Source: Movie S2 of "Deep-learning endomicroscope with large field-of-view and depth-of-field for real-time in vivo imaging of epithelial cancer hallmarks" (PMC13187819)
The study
The authors build a pen-sized contact microscope with a phase mask and a neural network that reconstructs each image. They test it on targets, animal and human tissue, and the mouths of healthy volunteers.

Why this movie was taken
It belongs to the in vivo oral imaging. The lip mucosa of a healthy volunteer was stained on its surface with 0.01% proflavine, and the probe was held in gentle contact and moved by hand, pausing about 2 s per site before a shift of about 2 mm. Per the methods, illumination alternates at 1 Hz between blue light (proflavine fluorescence, reporting cell nuclei) and green light (label-free reflectance, vascular contrast from haemoglobin absorption). Single greyscale view of reconstructed frames, without mode labels in the two frames seen. Fluorescence exposure is about 65 ms, so probe movement can blur frames. The full field of view is 5.2 × 3.9 mm; scale bar 500 µm. Acquisition is about 15 frames per second; no clock is printed, and playback speed is not stated.

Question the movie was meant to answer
What can be seen of cell nuclei and small blood vessels in living lip mucosa during a handheld scan, and does it differ between sites?

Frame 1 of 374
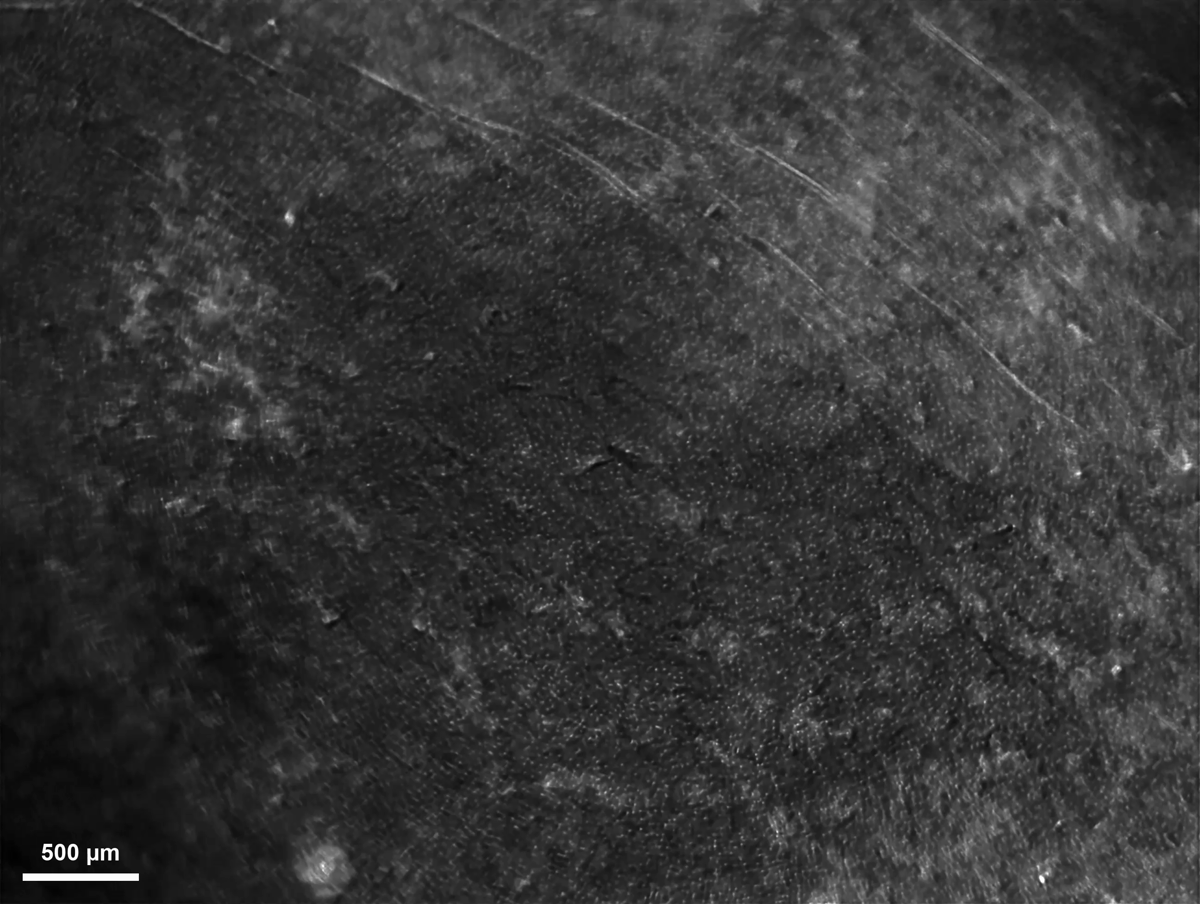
The inner lip is lined by a stratified squamous epithelium, normally non-keratinised. Basal cells divide, and their daughters flatten and widen as they rise, keeping their nuclei until they are shed into saliva. Beneath lies the lamina propria, whose capillary loops and deeper venules feed the avascular epithelium. Proflavine binds DNA and, applied topically, mainly marks nuclei near the surface; under green light, haemoglobin absorption should instead make blood vessels dark. Alternating the two as the probe moves tests whether nuclear pattern and microvasculature can be read site by site.

At this moment the epithelium shows its nuclei, so this is almost certainly the fluorescence phase. Thousands of small, separate bright points lie fairly evenly, roughly 40–60 µm apart in the close-up, as expected of broad, flattened superficial cells with small nuclei. I see no crowded cluster of nuclei, though the dim corners cannot be judged. The hazy bright patches are probably shedding cells, keratin or mucus holding extra dye, and the long, roughly parallel bright lines are probably shallow creases where dye collects. The few short dark slits look more like surface creases or lifted cell edges than vessels; no branching vascular network is visible yet. Streaked nuclei near the margins may reflect motion or defocus rather than elongated cells.

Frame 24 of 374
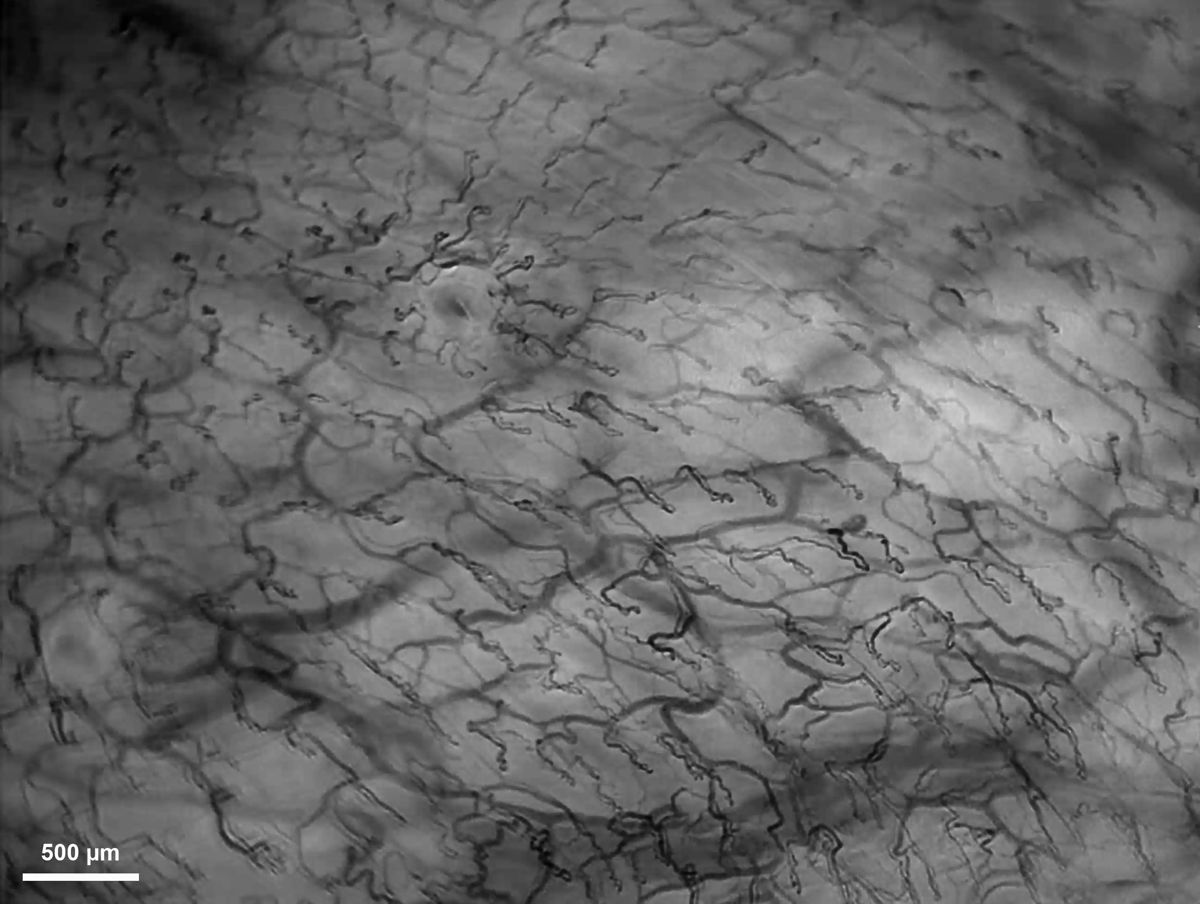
The lamina propria's blood supply is now visible beneath the same epithelium, because haemoglobin in red cells absorbs the green light. Fine, twisted hairpins, many around 200 µm long, are probably capillary loops rising into the connective-tissue papillae to feed the avascular epithelium. They branch from broader, softer-edged vessels, probably deeper venules and arterioles. Many central loops lean the same way, while others toward one side appear as dots or commas, probably papillae seen closer to end-on.

Loops also ring a pale disc with a dark centre, likely the opening of a minor salivary gland duct; a second pale disc at the edge may be similar.

The nuclear pattern returned almost unchanged between vascular views, so the switch reflects illumination, not a tissue response. The same vessels persist and stay dark, so contact has not visibly blanched them; their softer contrast at times probably reflects changing focus or contact, not perfusion.

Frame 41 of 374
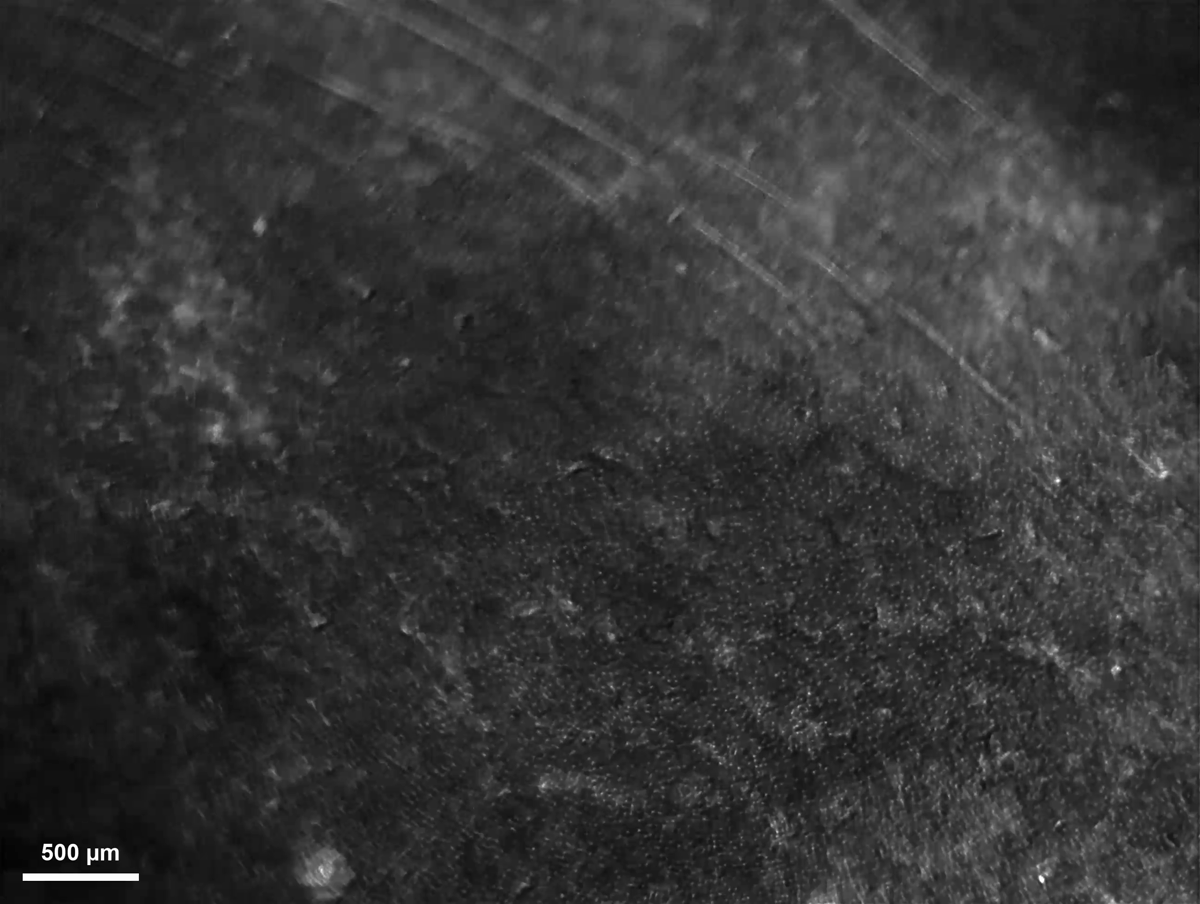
The surface epithelium is back in view above the same capillary bed, and the two layers show different organisation. Over the lamina propria's branching loops, the superficial cells keep an even scatter of separate nuclei, with no obvious rows or rings matching the vessels. The vessels are not wholly hidden, however: fluorescence is faintly dimmer along their paths, by roughly a tenth, and this lasts through settled frames as well as near the switches. Haemoglobin below the nuclei probably absorbs blue excitation and some of the emitted light, so most proflavine signal comes from cells above the blood supply, but not from a layer opaque to it.

A small, nucleus-free pit interrupts the epithelium close to where the loops encircled the pale disc, which modestly supports a minor salivary duct opening. The bright, round body about 200 µm wide near the field's edge could be dye-rich mucus or keratin, perhaps at another opening.

The mucosa then shifts slightly out of focus along the creases: they blur and double while nuclei lower down stay distinct and landmarks hardly move. The soft lip has probably tilted or lifted locally against the probe. The loops had also softened and sharpened again before the switch, favouring changing contact over altered blood flow.

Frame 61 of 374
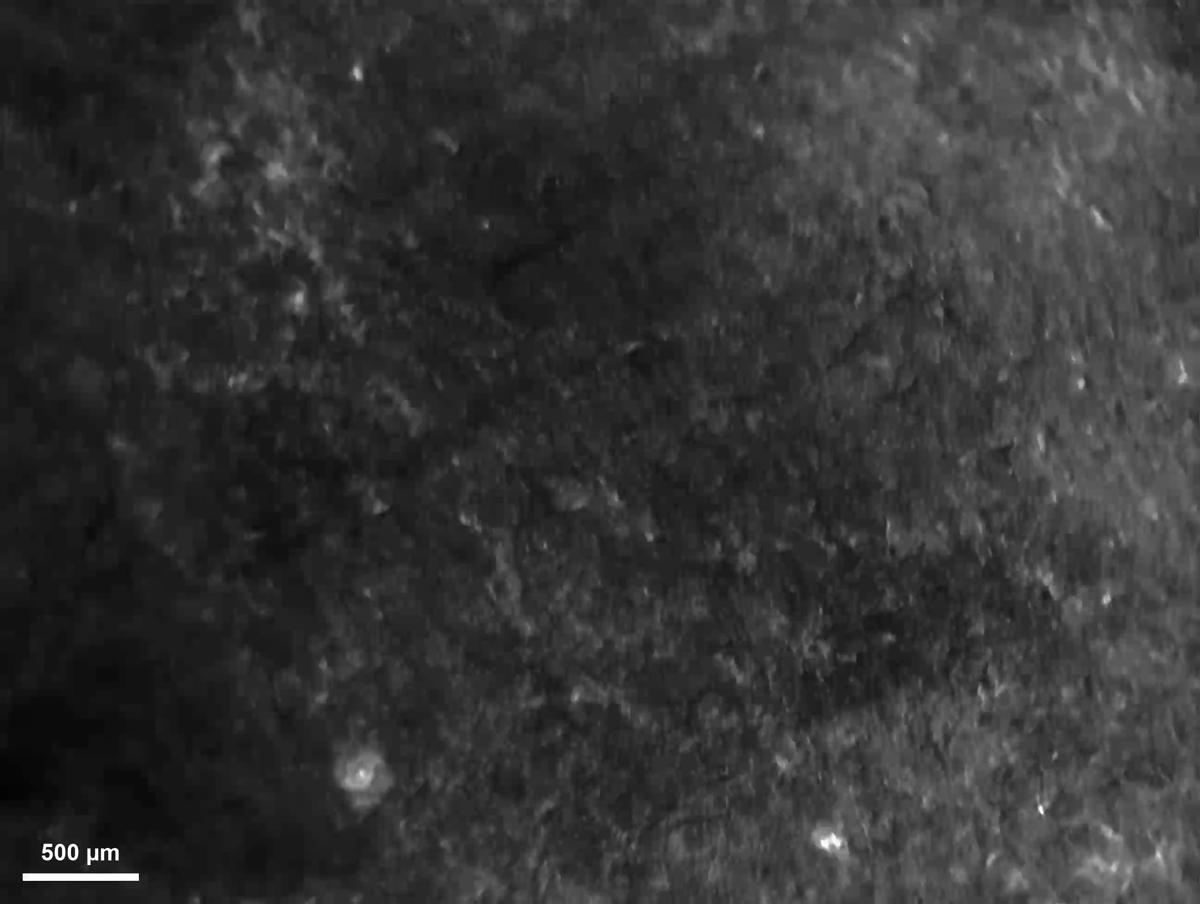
The mucosa is sliding under the probe, carrying epithelium and capillary bed together. The round bright body, hazy patches and pale disc with its ring of loops all travel the same general way, by about 0.4–0.8 mm. The shift is uneven, so the lip probably also turns slightly or stretches. During the vascular view, loops on one side soften and double while the broader vessels there darken, probably because contact or focus shifts toward deeper vessels; the loops persist, so there is no clear blanching.

When the nuclei should reappear, they are smeared or lost in haze, which reflects motion and defocus rather than lost cells. The long bright lines have gone although their tissue remains in view, so they were probably temporary folds or dye-film edges, not fixed creases.

A faint dark streak now lies near a vessel's expected path. It is probably a stronger example of the vessel shadowing, since haemoglobin also absorbs blue light, although a surface crease remains possible.

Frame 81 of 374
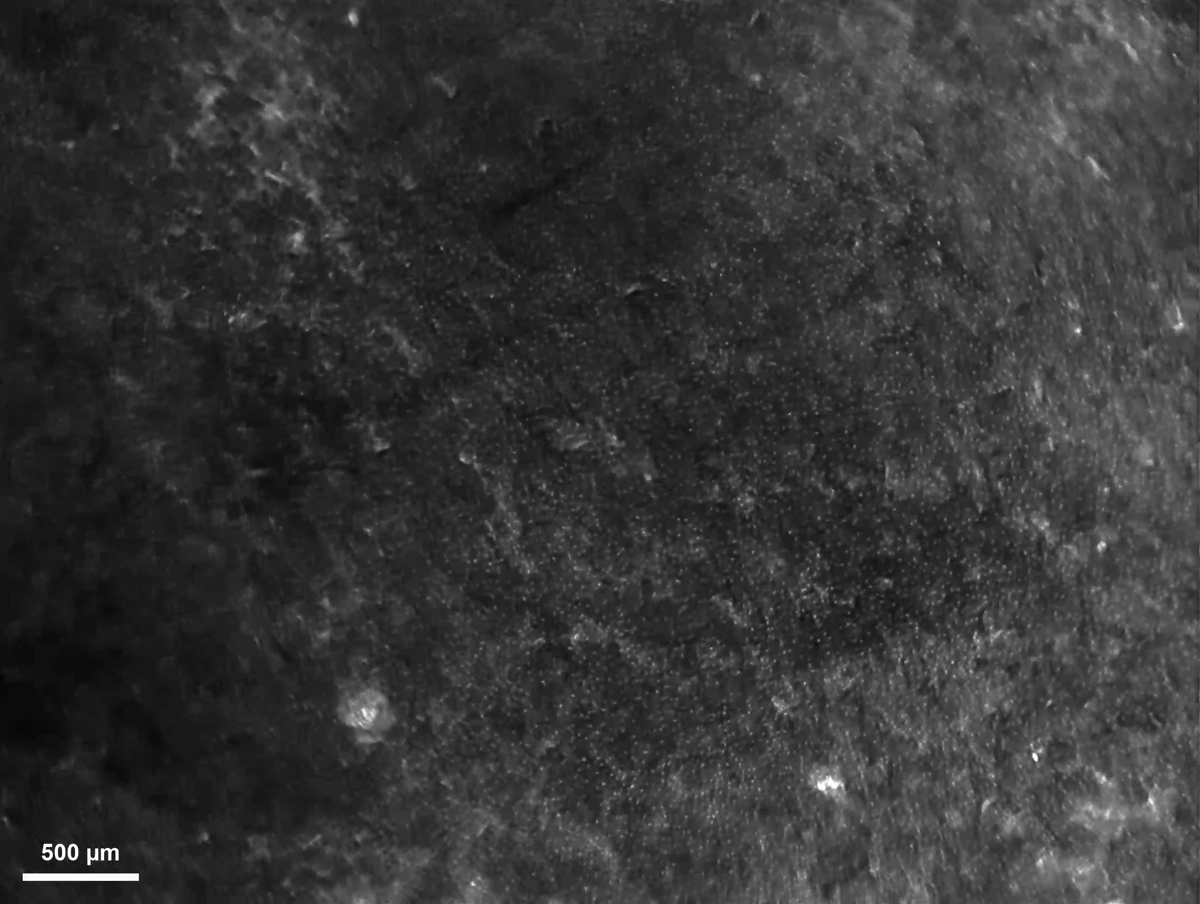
The capillary bed stays perfused as far as its contrast can show: the loops and the broader vessels feeding them keep the same branching and stay dark throughout the green-light phase. The mucosa has nearly stopped sliding. The round bright body has moved only about 0.25 mm, most of it early, followed by slow drift.

As the tissue settles, separate nuclei sharpen across the centre and one side, confirming that their earlier loss came from motion or defocus. The smooth margins still cannot be read as lacking nuclei.

The dark streak now falls on a straight vessel segment, a faint peaked line follows a vessel junction, and a broad dim area overlies a wide, blurred vessel. Each dark feature thus matches a vessel of its own width, fitting haemoglobin below the surface absorbing blue excitation and fluorescence from deeper tissue. Nuclei remain bright across the dim area, consistent with epithelial cells lying above the blood.

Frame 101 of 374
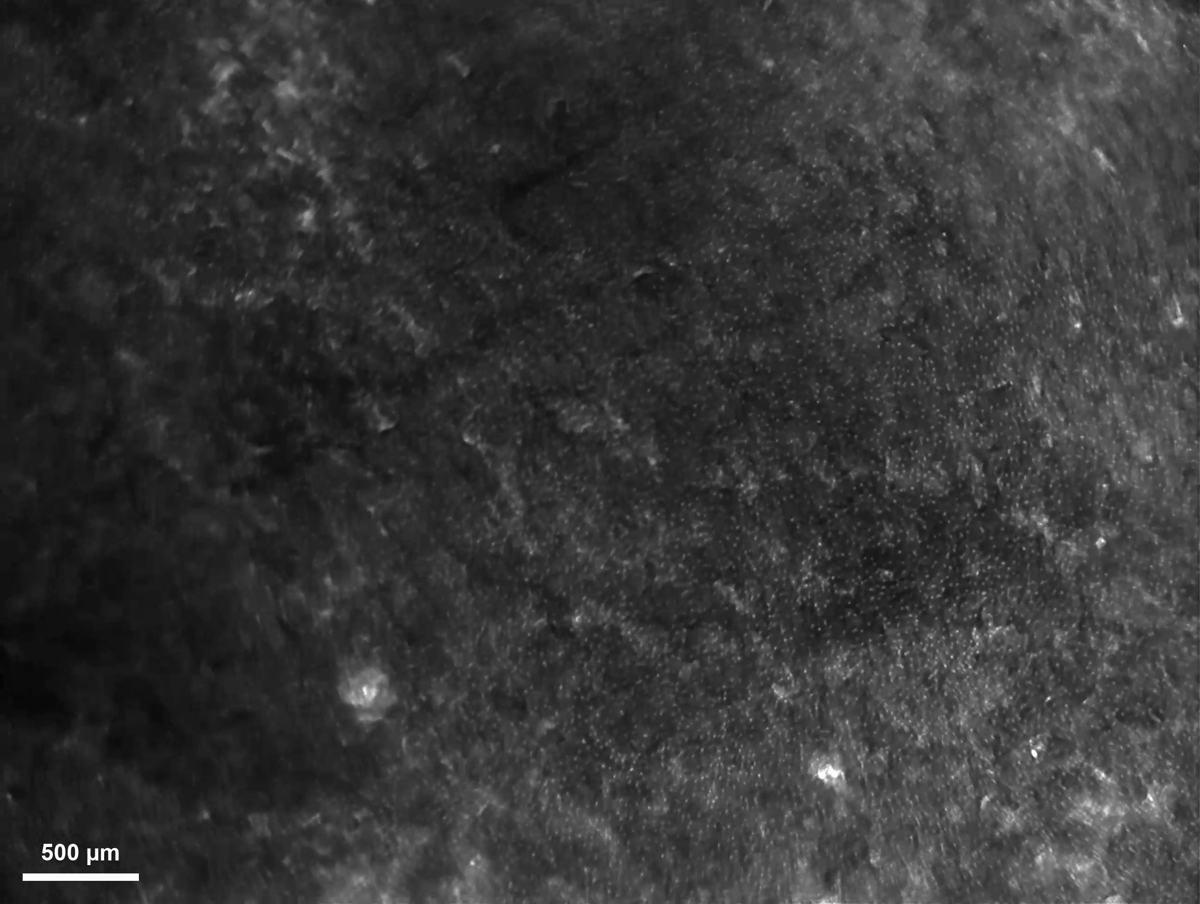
The lip mucosa is not settling evenly against the probe: it rests through the vascular view, then begins to creep and deform. Over the whole interval, tissue on the side carrying the round body travels about 100 µm, the centre about 60–80 µm, and the opposite side only about 20 µm. The soft sheet is therefore pivoting with some local compression. Nuclei sharpen somewhat over the side that hardly moves but soften over the creeping side and the adjoining centre. This happens within a few frames, too fast for dye uptake or cell rearrangement, so uneven motion and contact probably decide where cells can be resolved.

The straight dark streak persists through the settled fluorescence frames and by the end shows the bend of the vessel beneath it; the broad dim area also remains. Because these features outlast the switch, brief overlap of the two illuminations cannot be their only cause, and vessel shadows arising below the nuclei fit better.

The intervening vascular view shows the same dark loops and feeders, with no visible blanching or widening; these frames do not resolve whether red cells are flowing. Nuclei remain evenly scattered across the dim area, so I see no local crowding there.

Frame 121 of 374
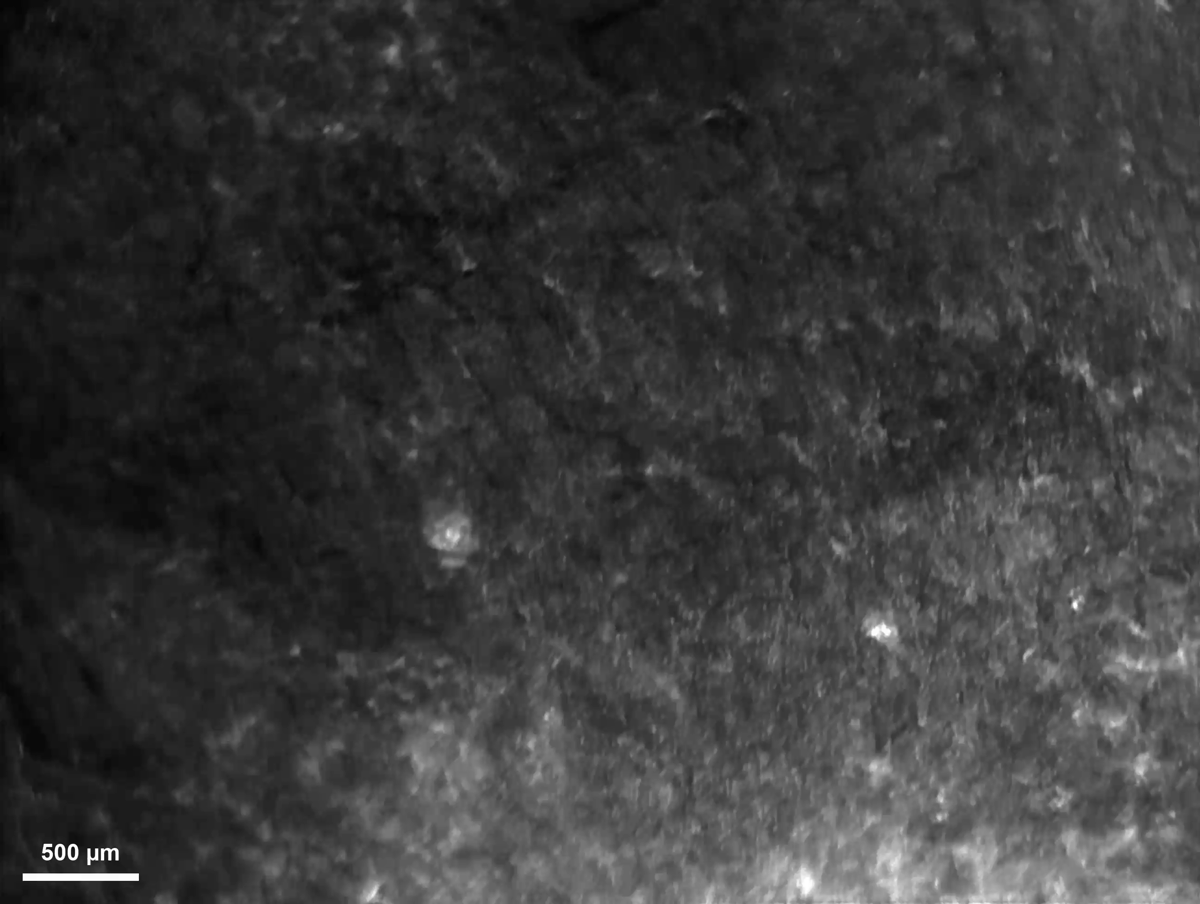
The mucosa is sliding again beneath the probe, carrying epithelium and capillary bed together. The round body travels about 0.75 mm, fastest during the vascular phase and then at roughly 30 µm per frame. That is enough to smear small nuclei during one exposure, so the return of fluorescence without an orderly nuclear scatter does not mean cells were lost; a focus change probably adds to it.

Under green light, loops across much of the field, including those around the second pale disc, soften and double, then partly sharpen again with the same branching. The first, loop-ringed disc is carried out of view. This quick recovery favours unsteady contact over a change in flow. The wide dark area broadens as the loops blur and stays somewhat broader; deeper blood coming into view, or a tissue fold, could explain it.

In fluorescence, fine dark lines now match vessels beside the second disc and a limb of a long, arching loop. They outlast the illumination switch, strengthening the case for haemoglobin shadows, although surface creases remain possible for lines running along the motion.

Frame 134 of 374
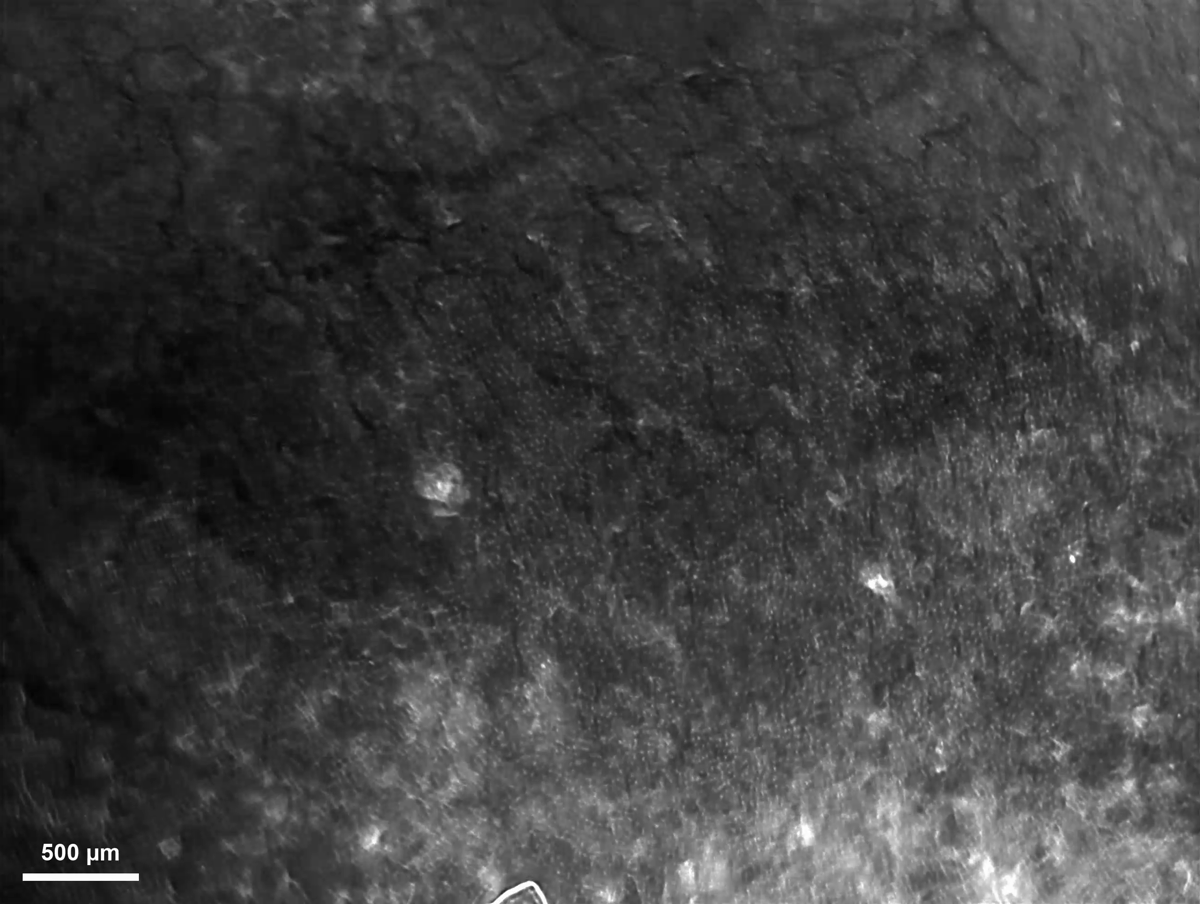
The mucosa is slowing almost to rest under the probe, and its surface nuclei become resolvable again. The epithelium and capillary bed move together by about 0.2 mm, with the round body and other landmarks shifting by similar amounts, so this is mostly sliding rather than the earlier pivot. Smears become separate nuclei about 40–55 µm apart, which supports motion blur, with perhaps some defocus, as the cause of their earlier disappearance.

Under green light, vascular pattern differs within one site. Dark, twisted loops crowd near the second pale disc, whereas farther away thinner, longer hairpins lie over broad, blurred vessels, probably deeper venules or arterioles. Papilla shape and tilt, or contact and depth, could explain this. The branching stays dark and unchanged, with no sign of blanching.

A hooked vessel reappears as a matching dark hook in fluorescence, further favouring haemoglobin shadows over creases. Nuclei stay bright and evenly scattered across the broad dim area, so the superficial cell layer shows no matching regional difference.

